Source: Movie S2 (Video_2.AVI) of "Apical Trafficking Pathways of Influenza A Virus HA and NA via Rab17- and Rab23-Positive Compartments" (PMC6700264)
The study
The authors ask how two influenza A envelope proteins, hemagglutinin (HA) and neuraminidase (NA), travel inside MDCK (dog kidney epithelial) cells after the trans-Golgi network. They use Rab proteins, small GTPases that mark different membrane compartments, and live confocal imaging.

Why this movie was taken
It belongs to the cholesterol-depletion experiments. Three panels are side by side; red is NA fused to mStrawberry (NA-mSB) in all. Left: comparison cells without drug, with green HA-EGFP, both proteins expressed from transfected plasmids. Middle: cells stably expressing green AcGFP-Rab17. Right: cells stably expressing green AcGFP-Rab23. Middle and right cells were pretreated with 16 µM lovastatin, transfected with NA-mSB, then given lovastatin plus 10 mM methyl-β-cyclodextrin (label mβCD) for 1 h before imaging. Yellow or orange means red and green overlap. One frame per second, clock 0 to 99 s; no scale bar visible. The left panel differs in green marker as well as treatment.

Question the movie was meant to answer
Where are the NA and Rab signals in cholesterol-depleted cells, and how do they behave over time compared with the signals in the untreated cell?

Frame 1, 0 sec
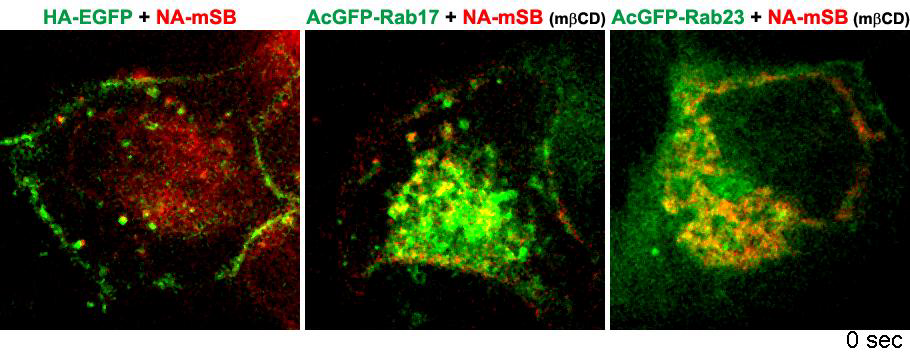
Influenza HA and NA are membrane glycoproteins made in the endoplasmic reticulum (ER) and passed through the Golgi to the plasma membrane, which in polarized epithelia means the apical, budding surface [PMC3265303]. Rab GTPases help define the carriers: other work links Rab17 to apical recycling endosomes and transcytosis in epithelia [PMC5339883], and Rab23 to plasma membrane and endosomes [PMC5333778]. HA and NA favour cholesterol-rich membrane, and lowering cholesterol blocks HA between trans-Golgi and surface [PMC3265303], so lovastatin plus mβCD tests whether NA's late route shares that need.

In the untreated cell, HA has reached the cell margins and also sits in separate cytoplasmic puncta, several of which carry NA, as expected of post-Golgi carriers. Much NA remains as a diffuse central haze, perhaps partly ER. In the depleted Rab17 cell, Rab17 fills a large clumped mass with patchy NA; a few puncta and faint NA at the margins lie outside it. An untreated Rab17 cell of the same study also has a compact Rab17 mass, so the mass alone is no sign of retention. In the Rab23 cell, NA fills a convoluted mass overlapping Rab23 and continues as a rim around a dark, probably nuclear, area, so some may be ER or nuclear envelope; an untreated Rab23 cell of the study instead shows separate NA puncta. One frame cannot show whether transport has stopped.

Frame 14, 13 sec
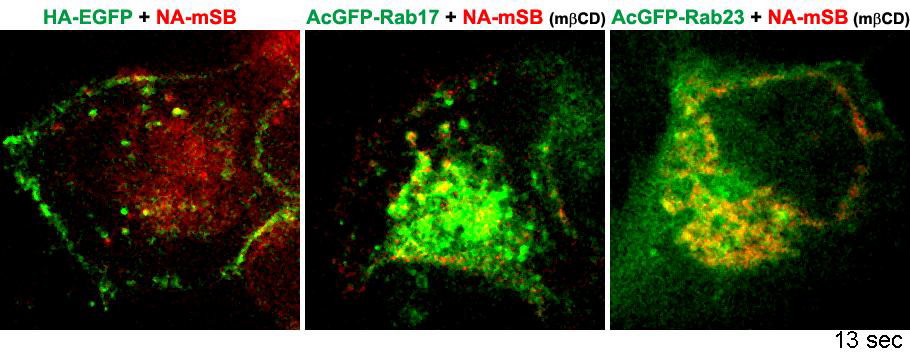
In the untreated cell, some carriers shift position within seconds while others stay put, the stop-and-go pattern expected of post-Golgi transport. One HA punctum below the NA haze holds still for about 5 s, then appears to run outward within 2 s and slow to a drift; NA lies ahead of HA during the run, so it probably carries both, displaced between the two channel scans. An HA/NA punctum beside it hardly moves. Motor transport along microtubules probably drives such runs, although cytoskeleton is not labelled. Near the top of the haze, another HA punctum roughly doubles its NA signal by about 6 s, keeping both to 13 s. Two carriers may have docked or fused, or a carrier may have drifted into focus.

In both depleted cells, the NA- and Rab-containing masses keep almost the same outline and internal clumps, and the few Rab17/NA puncta nearest the Rab17 mass stay in place. This supports retention without proving it, since single vesicles inside a crowded mass could move unseen.

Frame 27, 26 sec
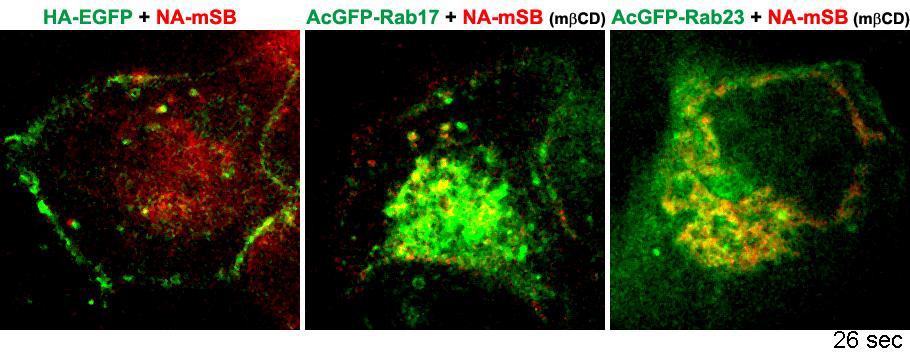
In the untreated cell, carriers reach the margin by quick runs and often turn back. An HA/NA carrier crosses the peripheral cytoplasm from about 14 s and is just inside the lower margin by 18 s, where it lingers, then slips along the edge at 26 s, consistent with arrival but with no visible fusion. Near the upper edge, an HA/NA punctum creeps outward from 13 to 22 s and is back near its start by 25 s, a reversal typical of organelles pulled by opposing motors. Beneath the haze, an HA punctum holds until 18 s, stretches at 20 s, is compact near its old place at 21 s and then leaves view. The HA/NA carrier above the haze shuttles sideways yet mostly keeps both signals, which favours shared cargo. Beside the upper haze, a faint broad HA patch opens into a widening ring, as a membrane dome rising through the optical section would.

In the depleted cells, the Rab17/NA puncta outside the mass shift only slightly, and a lone Rab23 punctum stays put. Both masses largely keep their form, so isolated compartments, not just crowded ones, lack long runs here.

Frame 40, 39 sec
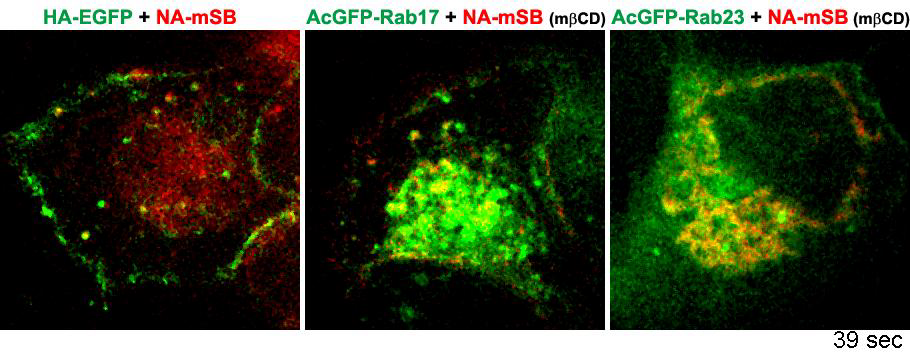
In the untreated cell, reaching the cell edge does not mean a carrier is delivered at once. The HA/NA punctum near the lower margin is still intact at 39 s: it shifts along the edge by about 32 s, is back near its old place at 35 s, then shifts again. That weakens my earlier hint of delivery and suits a carrier tugged by opposing motors or loosely tethered at the cortex, if it is the same carrier. Another HA/NA punctum sits at the upper margin from about 35 s. An HA punctum with some NA enters view at 28 s, travels for about 4 s and then parks. An HA-rich punctum comes alongside the long-lived HA/NA carrier above the haze at 33 to 34 s, after which that carrier dims, perhaps by leaving focus. The HA-lined ring beside the haze is widest at about 28 to 34 s and starts narrowing by 39 s, so the surface bulge it may outline has probably passed its peak.

In the depleted cells, the Rab17/NA puncta and the lone Rab23 punctum still hardly move, and both masses keep their form. Sustained immobility beyond the crowded regions strengthens the case for impaired transport.

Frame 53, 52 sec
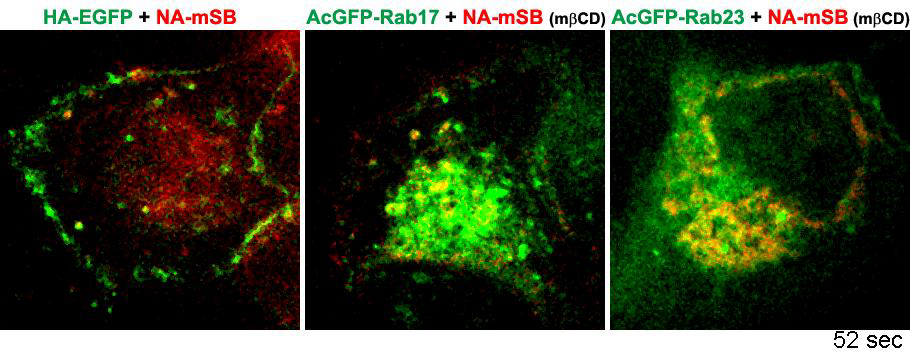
The untreated cell remodels HA-bearing membrane as well as moving small carriers. Beside the upper part of the NA haze, the large HA ring narrows steadily and brightens from 39 s to a compact patch by about 51 s, with only faint NA. It had first appeared as a patch and widened, so patch, ring and patch in sequence fit a dome of plasma membrane rising through the optical section and sinking back. That is probably a bleb, which actomyosin retracts over about a minute in other cells [PMC4632591]; a large vacuole or macropinocytic cup passing through focus remains possible.

The HA/NA carrier near the lower margin moves toward the edge by 41 s, largely pauses until 48 s, then jumps back along the margin by 50 s, still intact. This back-and-forth fits opposing motors better than prompt delivery. Another HA/NA punctum, at the lower haze border, stays put, so untreated carriers are not all mobile.

In the depleted cells, the Rab17/NA puncta, lone Rab23 punctum and both masses again keep their places, extending the contrast without identifying its mechanism.

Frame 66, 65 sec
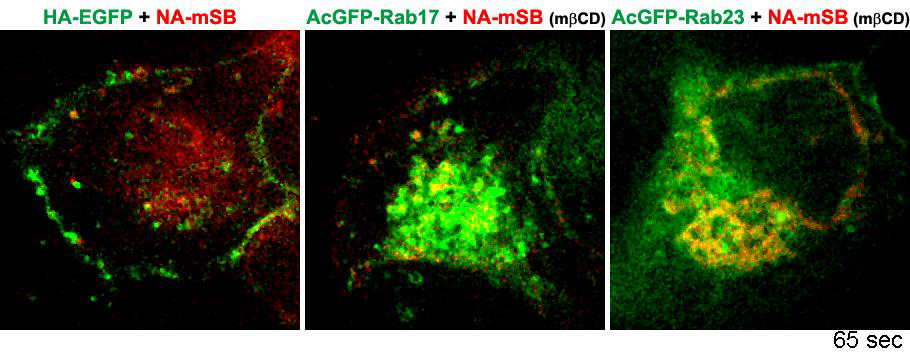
In the untreated cell, separate carriers meet and part, and one reaches the margin. Above the haze, an HA-rich and an NA-rich punctum touch at 54 to 55 s and lie apart again at 56 s; the HA-rich one leaves view by about 60 s, while the other keeps NA and shows HA again at 64 s. This is better explained by a passing contact than by cargo sorting.

Near the lower margin, an HA/NA carrier appears to jump inward at 53 to 54 s, lies farther up the margin at 55 to 56 s, then works back down to meet the HA-lined edge at 64 s. A second HA/NA carrier, parked farther in from about 57 s, sets off at 63 s and is running outward at 65 s with NA offset from HA along its path, as expected if it moves between the two scans. One HA punctum beside the haze stays parked throughout. The HA patch left by the ring shrinks and is gone by about 60 s. The border with the neighbouring cell thickens and begins to look double.

In the depleted cells, the Rab17/NA puncta, both masses and the NA rim hold position, but the lone Rab23 punctum vanishes at about 58 s and returns only faintly, perhaps out of focus.

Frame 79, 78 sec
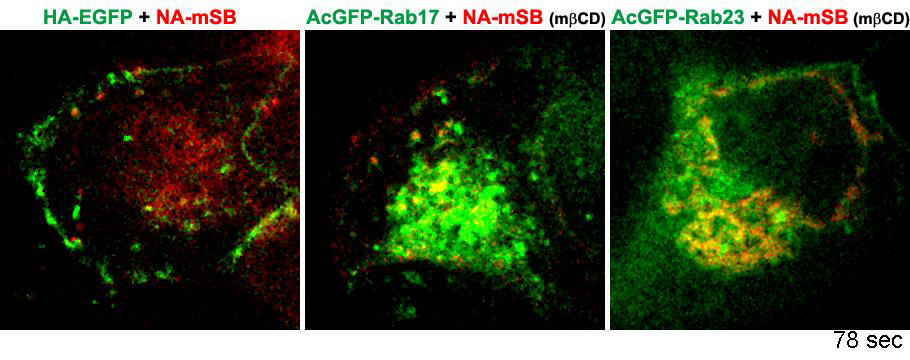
In the untreated cell, two HA/NA carriers travel toward each other near the lower-left margin and meet. One ends a fast outward run by 67 s, parks just inside the margin until about 74 s, then heads back; the other, parked lower down, moves up to meet it by 77 s. At 78 s a stretched HA structure has NA beyond both ends, as two carriers already separating between the HA and NA scans would give, though a membrane tubule is possible. A third HA/NA punctum stays against the HA-lined edge from 65 to 78 s without fading, so contact with the margin need not bring prompt fusion.

Above the haze, NA that looked spread out at 65 s is a compact HA/NA punctum by 67 to 69 s. An HA/NA punctum near the upper margin stays parked. The double border with the neighbouring cell opens into a loop by 70 to 73 s, then only its inner, bulged side remains, probably a bulge pushing into this cell. Faint HA returns from about 74 s where the earlier ring closed.

In the depleted cells, the larger Rab17/NA puncta, both masses and the NA rim keep their places, with no comparable excursion; the lone Rab23 punctum is gone by about 70 s.

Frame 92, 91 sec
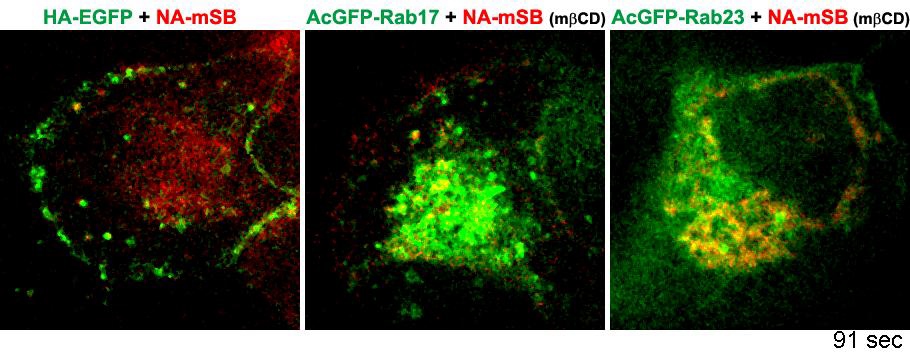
In the untreated cell, carriers inside the lower-left margin shuttle along different paths rather than flowing steadily outward. The stretched HA structure seen at 78 s resolves by 79 to 80 s into two HA/NA carriers moving apart. One lies farther up the margin at 80 to 82 s; HA puncta then appear back below and inward by 84 to 89 s, consistent with a reversal, though I cannot be sure it is one carrier. The other drifts inward until about 87 s, slows, then slips slightly back. Opposing motors probably produce these reversals. An HA/NA punctum appears beside the border with the neighbouring cell at 82 s and parks just inside it by 84 s. The HA/NA punctum near the upper margin stays parked, with no visible delivery. Where the earlier HA ring closed, a faint HA patch again widens into a ring by about 88 s, so the membrane bulge probably rises a second time.

In both depleted cells, the masses, the NA rim and the brightest Rab17/NA punctum keep their places with only brightness flicker, so confinement persists while untreated carriers keep switching direction.

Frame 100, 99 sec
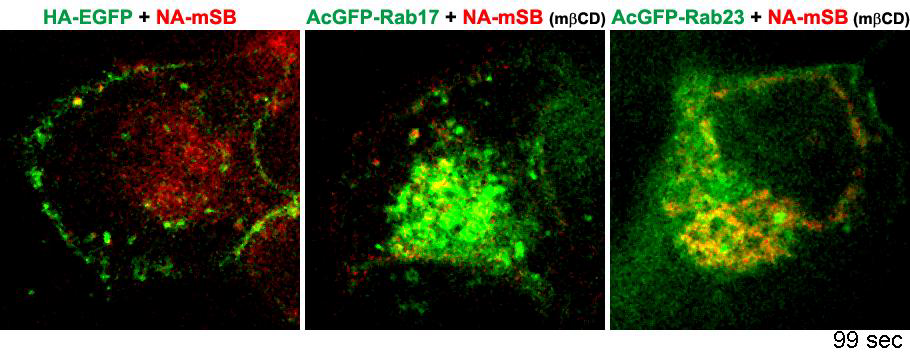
In the untreated cell, carriers keep pausing and restarting to the end. An HA/NA punctum beside the border with the neighbouring cell stays almost still until 96 s, then shifts toward the border by 98 s and is small and faint next to NA signal at 99 s. That could be arrival at the membrane, but loss of focus is equally possible and no fusion is visible. Near the lower-left margin, one HA/NA carrier remains parked and looks elongated at 99 s, while another lies at the margin by about 93 s, is back farther in by 97 s and is lost from view at 99 s, if it is one carrier. The upper-margin HA/NA punctum stays parked, and the second faint HA ring beside the haze is still open.

In both depleted cells, the masses, the NA rim and the brightest Rab17/NA punctum hold position. Over 99 s, most NA stays in or beside Rab17- or Rab23-bearing membranes without clear long runs, consistent with cholesterol-dependent late transport. The movie cannot separate cholesterol loss from broader mβCD effects, cell-to-cell differences or the change of marker.

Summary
HA and NA are made in the ER, pass through the Golgi and leave in carriers bound for the plasma membrane; other work places Rab17 and Rab23 on endosomal membranes. In the untreated cell, HA lines the margins while much NA stays in a central haze. Puncta, many carrying both HA and NA, pause, run and reverse: one runs to the lower margin at 14 to 18 s, two meet and part at 76 to 80 s, and some stay parked. Opposing motors probably drive this. One HA/NA punctum sits against the edge from 64 to 79 s, yet no fusion is visible. A large HA ring opens from about 14 s, is widest at 28 to 34 s and closes by about 55 s; a second opens after about 75 s.

In the depleted cells, NA stays mostly in large masses overlapping Rab17 or Rab23 from 0 to 99 s. The brightest Rab17/NA punctum barely moves. A lone Rab23 punctum fades from view between about 58 and 70 s.

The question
Partly answered. In depleted cells, NA lies mainly in large masses that overlap patchily with Rab17 and extensively with Rab23, plus a rim around the probable nucleus, faint margin signal and scattered Rab17/NA puncta. These keep their layout while untreated HA/NA puncta change position within seconds. The study's Movie S1 supplies the missing Rab-marked controls: without drug, NA sits in many separate, moving Rab17 or Rab23 puncta. The correlation between NA patterns 3 s and 10 s apart falls from 0.57 to 0.35 (Rab17) and 0.73 to 0.47 (Rab23) there, but only from 0.79 to 0.74 and 0.94 to 0.94 after depletion. The compact Rab17 mass is present without drug too, so the lost mobility, and in the Rab23 cell the loss of separate NA puncta, are the stronger evidence. This supports reduced movement of NA-bearing membranes. It does not prove that cholesterol loss blocks delivery: each condition shows essentially one cell, crowding could hide vesicle movement, and mβCD may act more broadly.

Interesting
First, the untreated cell's surface seems to pulse. HA appears as a patch, widens to a ring and closes to a patch, then repeats about a minute later, as a bleb rising and sinking through the section would look. The neighbour border also bulges inward at about 63 to 76 s, and the outer left corner withdraws gradually from about 30 s to the end. I am sure of the shape changes, not their cause. Z-stacks with membrane and actin markers would test it.

Second, Rab membranes are steady but not frozen after depletion. A Rab17 ring below its mass and an NA-poor Rab23 spot in its mass are present throughout, whereas one of the Rab17 puncta slips slightly toward another and the lone Rab23 punctum disappears. Loss of focus could explain the disappearance. Volumetric tracking and Rab photobleaching recovery would test it.

Third, HA is prominent at untreated margins while NA is mostly central, although a second HA/NA cell, in Movie S1, shows both proteins in both places. NA may leave the ER or Golgi more slowly in this cell, or simply be expressed differently. Synchronized release of both proteins, with ER and Golgi markers and swapped tags, would test it.

